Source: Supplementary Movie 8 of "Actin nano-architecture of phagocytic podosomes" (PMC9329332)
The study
The authors use super-resolution microscopy to study podosomes, actin-rich adhesion structures, in macrophages. They use frustrated phagocytosis: cells are plated on glass printed with small disks of IgG antibody (made with stamps giving disks 3–3.5 µm wide, 8 µm centre to centre) and try to engulf the disks, which stay attached to the glass. In this model podosomes are arranged around the edges of the disks. The authors also look at where other proteins and microtubules lie relative to the actin.

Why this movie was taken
It is a live view of microtubule ends and actin together. RAW 264.7 mouse macrophages express EB3-EGFP (green), which marks the plus-ends of microtubules, and Lifeact-Halo labelled with Janelia Fluor 549 (magenta), which marks F-actin. The IgG itself is not shown as a separate colour. Single panel, TIRF-SIM (structured illumination limited to the region next to the coverslip), one frame every 2 s for 1 min 24 s; the printed clock appears to be min:s. Scale bar 5 µm.

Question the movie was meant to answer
How do microtubule plus-ends behave during frustrated phagocytosis, and how does their movement relate to the podosomes?

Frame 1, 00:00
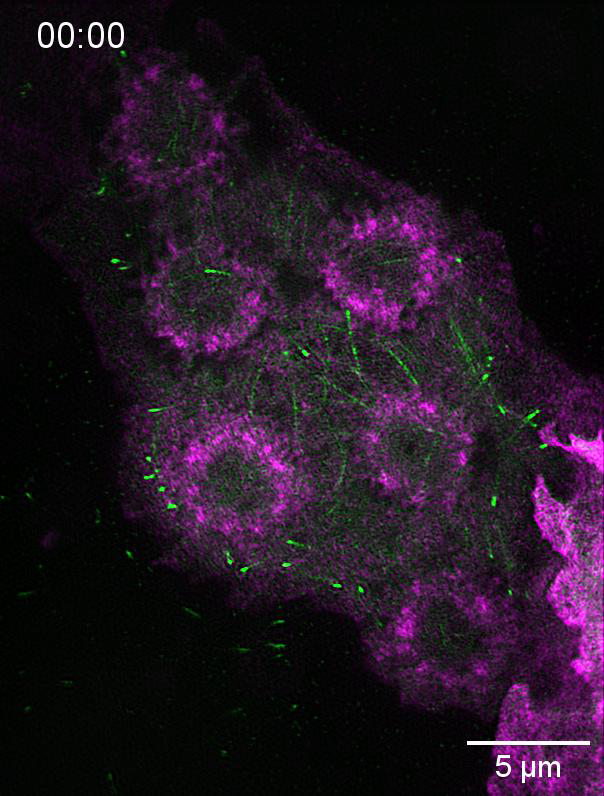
A macrophage has spread over several IgG disks it cannot lift off the glass, so its phagocytic machinery is caught in an engulfment that never finishes. In macrophages generally, Fcγ receptors that bind IgG signal through Syk and Rho-family GTPases to drive actin assembly. Here that actin is organised into podosomes, adhesions with a dense F-actin core anchored to the membrane by integrins and their adaptors. Lifeact shows six rings of actin puncta, about 3.5–4 µm across from crest to crest, with actin-poor centres, as expected if podosomes line the disk edges, so the sites are already established at the start.

EB3 binds the stabilising cap of growing microtubules, so each comet marks a plus-end adding tubulin. Many ends are growing near the cell margin, and others lie between the rings, where fainter EB3 also traces stretches of microtubule lattice. One bright end abuts a podosome ring and another lies inside a neighbouring ring, so the actin does not exclude microtubules, though TIRF shows only those close to the glass. Comets beyond the actin-labelled margin probably belong to a neighbour with little Lifeact.

The coming frames can test whether growing ends stop at, skirt or cross the podosomes; a still cannot establish their paths.

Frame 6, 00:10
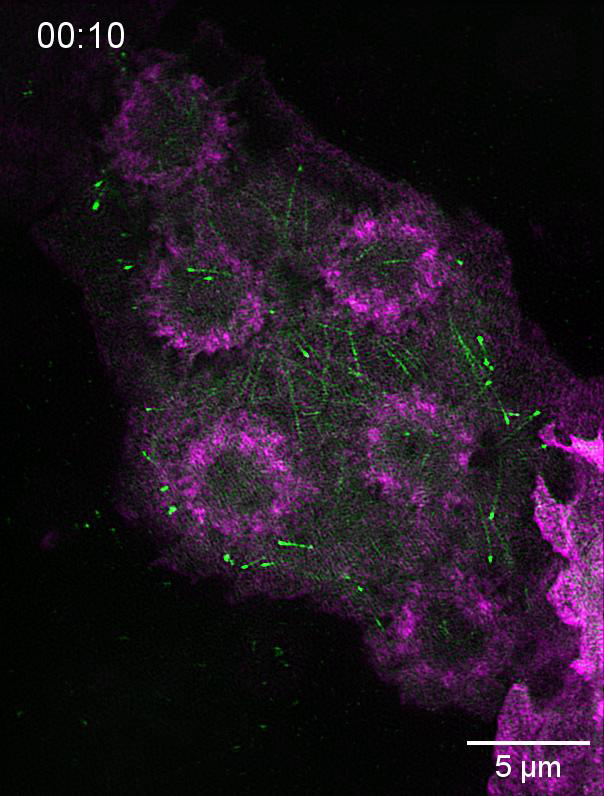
Over ten seconds, microtubule ends change far more than the podosome scaffold: the six actin rings hold their places, with only small rearrangements among their puncta. In macrophages generally podosomes live for minutes, so this stability is expected.

The plus-ends do not all grow steadily. The EB3-marked end touching one ring stays at its podosomes for about 6 s, then its bright tip fades, perhaps because it lost its cap and began to shorten or lifted out of the TIRF layer. The end inside the neighbouring ring lingers, then advances about 0.7 µm late in the interval, as a second end starts growing beside it in the opposite direction. In the uppermost ring, an end that comes into view at 00:04 grows about 0.8 µm outward in 4 s (0.2 µm/s), reaches the inner side of a podosome at 00:08 and is gone by 00:10. An EB3 spot also appears inside a further ring at 00:10, so growing ends reach several disk interiors, though how they got past the actin is not resolved.

Several margin comets barely advance. EB caps normally decay within seconds of growth stopping, so these ends are probably adding tubulin slowly against actin or membrane. Contact alone does not show that podosomes capture them.

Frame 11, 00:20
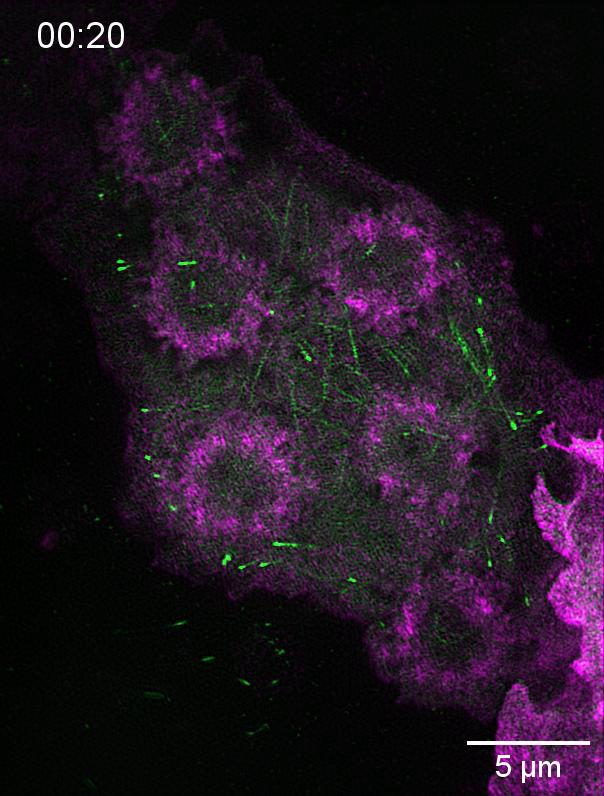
Within one podosome ring, a growing microtubule loops round the disk interior without reaching the actin. Its EB3-marked plus-end grows across the interior, curves back and turns again, drawing a clockwise loop only about 1.3 µm wide. The path is roughly 3 µm in 10 s, about 0.3 µm/s, which is typical of free plus-end growth. Because the tip turns about half a micrometre or more short of the podosomes, it is not visibly deflected by hitting them. The polymer may instead be bent because its older part is confined by the ring or the membrane pressed over the disk, or because motors or crosslinkers steer it.

A second end in that ring behaves differently, staying at the podosomes with its EB3 cap intact, which suggests slow, obstructed growth. In another ring, an EB3 spot in the disk interior flickers at one place, as if a microtubule pointed steeply at the glass. Many margin ends also barely advance, while short-lived comets beyond the actin-labelled edge change position from frame to frame, suggesting less hindered growth there. All six actin rings persist, so this variety arises around a nearly fixed scaffold.

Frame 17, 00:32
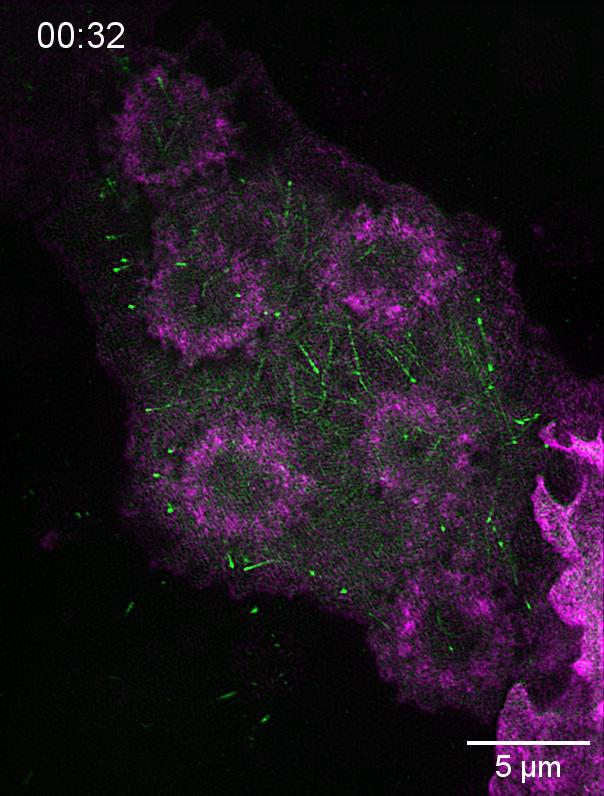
Growing microtubules keep probing the podosome rings from inside, and none is clearly seen to cross. In the ring where an end looped earlier, that EB3-marked tip grows on to the inner edge, about 1.5 µm in 8 s, then loses its bright signal. Its neighbour keeps a cap beside the podosomes throughout, dimming late, and a third end is held just inside the opposite inner edge from 00:24. In the uppermost ring, a tip creeps about 0.4 µm from 00:22 to 00:30 and stops against the inner side of the same podosome that an end reached at 00:08.

Slow growth is not special to podosomes, though. Between the rings, one comet gains only about 0.7 µm in 12 s (near 0.06 µm/s) while its EB3-decorated trail lengthens, and a nearby end advances, then stalls from about 00:26. An EB3 spot over another disk stays at one point in the actin-poor interior. Another microtubule curves into a hook between the rings, probably because its growing end is deflected or the polymer buckles under load. Obstruction by the cortex or membrane could therefore explain many pauses without capture by podosomes. The six actin rings persist, with no visible remodelling where ends arrive.

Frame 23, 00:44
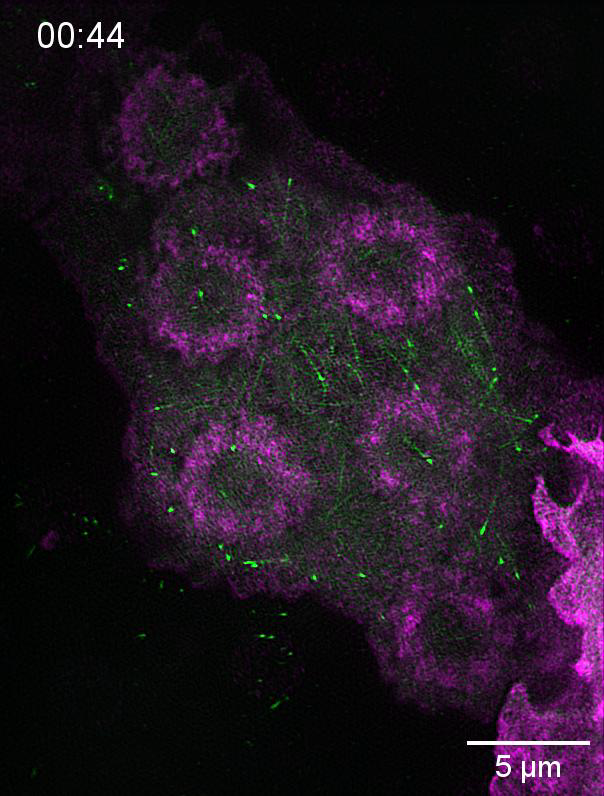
A growing end again loops within a podosome ring instead of leaving it. In the ring where an end circled earlier, an EB3-marked tip appears near the inner edge at 00:34 and grows clockwise round the actin-poor interior at about 0.3 µm/s, close to the earlier track. It may be the same microtubule after rescue or a second one confined in the same way.

In another ring, the end that had stayed at one point in the disk interior since about 00:10 starts to run: after 00:40 it grows about 1.3 µm in 4 s toward the far edge, 0.3 µm/s. It had probably been pointing steeply at the glass until its tip turned along the membrane, which would also explain its spot-like shape. Elsewhere, an EB3 spot appears at a ring's inner edge by 00:38 and stays put through 00:44, so podosome actin may block or hold it, or it too may be growing toward the glass.

Obstruction also occurs from outside: the end that stalled between the rings creeps about 0.3 µm to a ring's outer edge by about 00:42, keeping its cap. Yet another comet creeps similarly slowly away from any ring. In the uppermost ring, the tip that had paused at the actin is gone. The podosome rings again persist.

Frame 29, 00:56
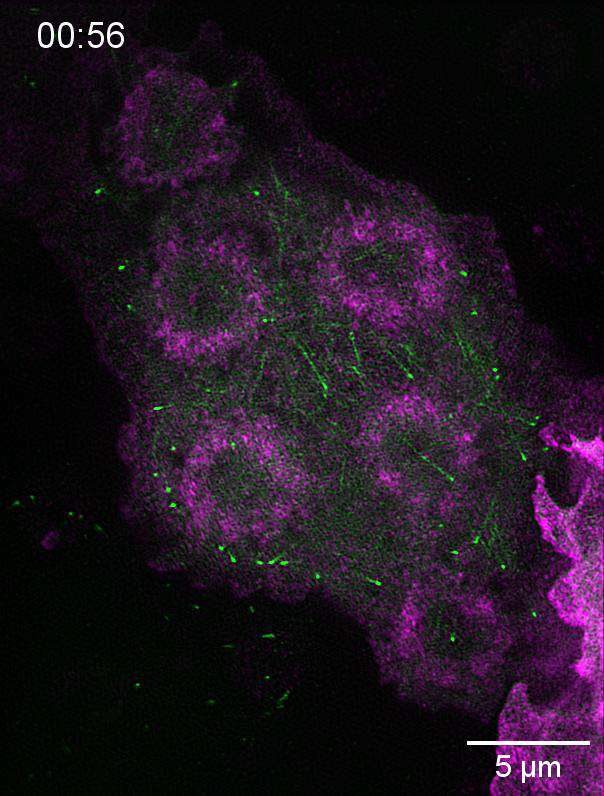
A growing microtubule now gets in among the podosomes from inside a ring, probably by finding a gap. The EB3-marked end that began its run at 00:40 advances about 0.75 µm by 00:48 (0.2 µm/s), then gains only about 0.4 µm over the next 8 s. It reaches an actin-sparse sector between podosome clusters by 00:56, so the ring looks like a porous barrier. The slowing suggests resistance from residual actin or membrane, though the end has not clearly left the ring.

Other rings show different fates. The looping end completes its second circuit by 00:48, then largely loses its EB3 signal, either through cap loss or by leaving the TIRF layer. Another stays at its ring's inner edge throughout, dimming late. A spot appears near the centre of the lowermost ring's disk at 00:46, away from the podosomes, and barely moves. The end that had reached a ring's outer edge loses its bright tip by 00:50 while its lattice trace remains briefly; by 00:54 a capped end lies on nearly the same line, a little farther back. Between rings, a long-trailed comet still creeps at about 0.04 µm/s, so slow growth remains widespread. The podosome rings persist.

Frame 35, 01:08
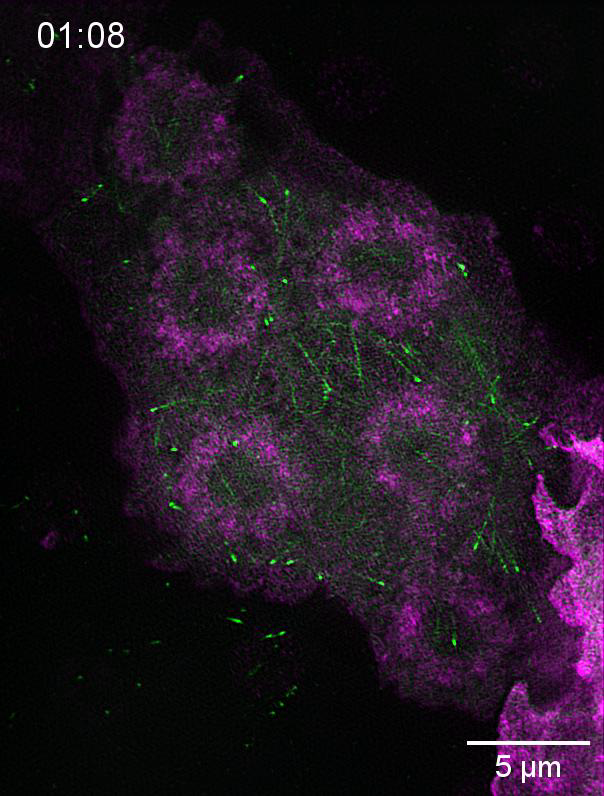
The microtubule that worked its way among the podosomes keeps growing, very slowly, through the gap. Its EB3-marked tip dims from about 01:00 but stays on the same line and moves about 0.5 µm in 12 s, near 0.05 µm/s, so that by 01:06 it is about level with the podosome clusters on either side. That is roughly a fifth of its speed over the disk interior, as expected if residual actin or membrane loads the tip. A weaker cap would fit slower growth, but the whole image is softer from 01:00 to 01:06, so part of the dimming is probably focus.

Elsewhere, ends hold their places. One keeps an EB3 spot at the inner edge of the neighbouring ring, with flicker, and another, over the lowermost disk and clear of its podosomes, gains only about 0.2 µm in 12 s. Inside the neighbouring ring an EB3 streak appears at 01:04 and persists, on the line where one had shown at 00:42–00:50, so the same microtubule probably rises from and returns to the TIRF layer. Between rings, one comet creeps about 0.3 µm toward a ring's outer edge, while another stays stalled. The podosome rings hold their places, so arriving and departing ends still produce no visible remodelling.

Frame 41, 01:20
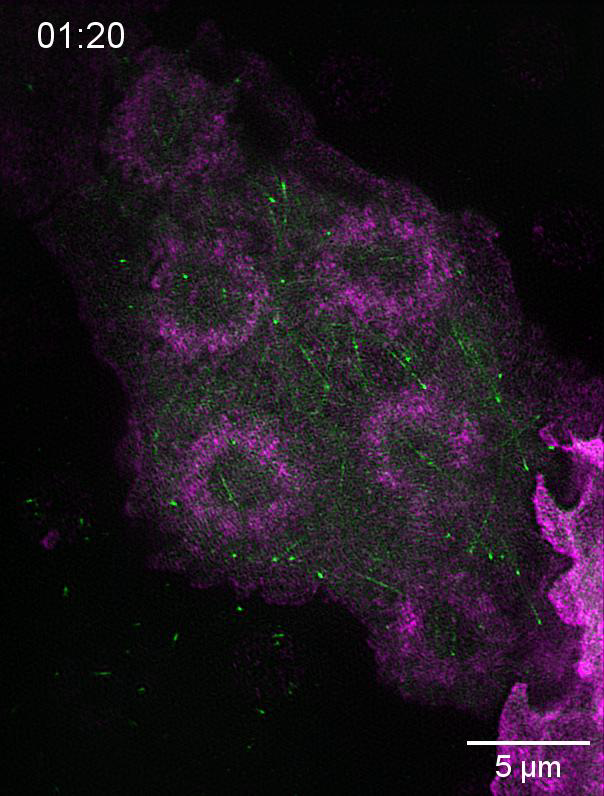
The microtubule in the gap finally grows past the podosomes. Its EB3-marked tip brightens again at 01:10–01:12, on the line it has followed since 00:40, and now lies about half a micrometre beyond the flanking clusters and just past the weak actin that spans the sparse sector. By 01:14 the bright tip is gone and a fading lattice trace remains, through cap loss followed by shortening or by lifting out of the TIRF layer. A gap in the ring can therefore probably serve as an exit, although the passage took more than 20 s.

Other ends mostly stall, and not only at podosomes. An EB3 spot appears at 01:10 over the interior of the ring where ends looped earlier, nearly 1 µm inside the actin, and barely moves. The long-lived end at a neighbouring ring's inner edge holds its position, then dims at 01:20, while the one in the lowermost ring gains about 0.4 µm as it dims. The whole image is softer at 01:20, so this dimming alone does not prove cap loss.

Between rings, a comet creeps about 0.4 µm in 12 s to a ring's outer edge, its cap intact. Podosomes therefore probably slow growth from both sides, though membrane or cortex seems to do so too. The rings stay in place.

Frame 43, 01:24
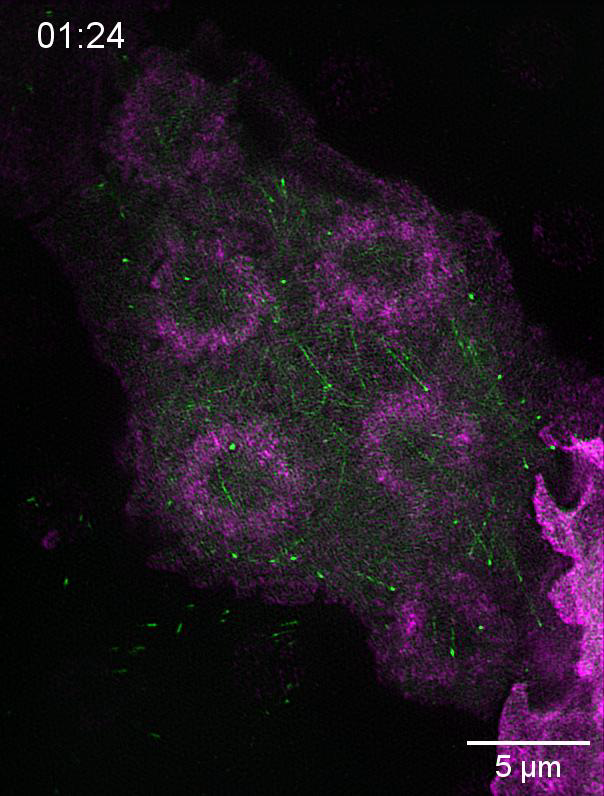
Two ends that had dimmed still have their caps: the EB3 spot at one ring's inner edge brightens sharply by 01:22, and the end over the lowermost disk is brighter by 01:24. The dimming was therefore temporary, not lasting cap loss. The first can probably keep adding tubulin slowly against podosome actin, but the second lies in the actin-poor interior, so membrane over the disk is the likelier obstacle there. A third spot, also inside its ring and clear of the actin, holds its place too.

The outcome still differs between ends. The comet that crept to a ring's outer edge stays capped, while another near a different ring loses most of its bright tip by 01:24, perhaps by cap loss or by leaving the TIRF layer. In the ring with the sparse sector, the lattice trace of the end that passed through weakens further.

All six podosome rings persist to the end. Over 84 s, microtubule ends loop within, stall beside and once slip between podosomes in a nearly fixed actin scaffold. This fits a porous barrier, but the movie alone cannot separate obstruction from capture, or show whether microtubules influence podosomes over longer times.

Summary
A macrophage held on IgG disks that it cannot lift off the glass keeps its engulfment machinery assembled as podosome rings, here six Lifeact rings about 3.5–4 µm across at the crest that stay in place from 00:00 to 01:24. Within them the puncta gradually rearrange, and ring signal falls by about 10–25%, though bleaching or focus could contribute. Microtubules change much faster around this scaffold. EB3-marked plus-ends grow at about 0.3 µm/s over actin-poor disk interiors: in one ring they loop clockwise twice, at 00:10–00:20 and 00:34–00:48, and in another an end held for about 30 s runs off at 00:40. That end slows to about 0.05 µm/s in a gap between podosome clusters and emerges just beyond them by 01:12. Many others creep or stall at podosomes, over disk interiors, between rings or near the cell margin. Some stay capped for tens of seconds, while others lose their bright tips, by cap loss or by leaving the TIRF layer. Podosomes probably act as a porous mechanical barrier, but slow growth elsewhere suggests that cortex or membrane also resists.

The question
The movie answers it partly. Most plus-ends inside a ring stay inside it: they loop without touching the actin, stop at an inner edge (00:08 and 00:30 in the uppermost ring, 00:38 onward in another), or hold still over the disk. Ends also approach outer edges from 00:32 to 01:24. One end gets through, but at a gap where podosomes are sparse and over more than 20 s (about 00:48–01:12). No end is clearly seen to cross a dense part of a ring, and podosomes show no visible response to arrivals. The frames cannot separate obstruction from molecular capture, because ends also stall away from podosomes. TIRF hides paths above the glass, and one cell over 84 s cannot show longer-term effects.

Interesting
First, some stalled ends keep EB3 far longer than the several seconds for which a cap usually outlives growth in vitro (PMC4829430). One inner-edge spot recurs from 00:38 to 01:24, with flicker. In vitro, ends stalled at rigid barriers with EB3 are prone to catastrophe, and CLASP suppresses this (PMC6035287), so CLASP-like stabilisation or very slow growth could explain it. I am fairly sure of the persistence, but not that it is one microtubule. Tubulin co-labelling and CLASP depletion would test this.

Second, several compact EB3 spots sit in disk interiors, clear of podosomes (00:10–00:38, 00:46 onward, 01:10 onward), and one then runs along the membrane. They may be microtubules reaching the disk from above and pressing on the membrane, perhaps aiding delivery to the phagocytic site. I am moderately confident. Fast volumetric imaging with a vesicle marker would test both ideas.

Third, two clockwise loops follow nearly the same track in one ring while staying short of the podosomes. One microtubule regrowing, a shared guide or confinement of the whole polymer could explain it, and confidence is low from two loops. Tubulin labelling would separate rescue from a new microtubule, and many rings could be scored for looping and exit against local actin density.

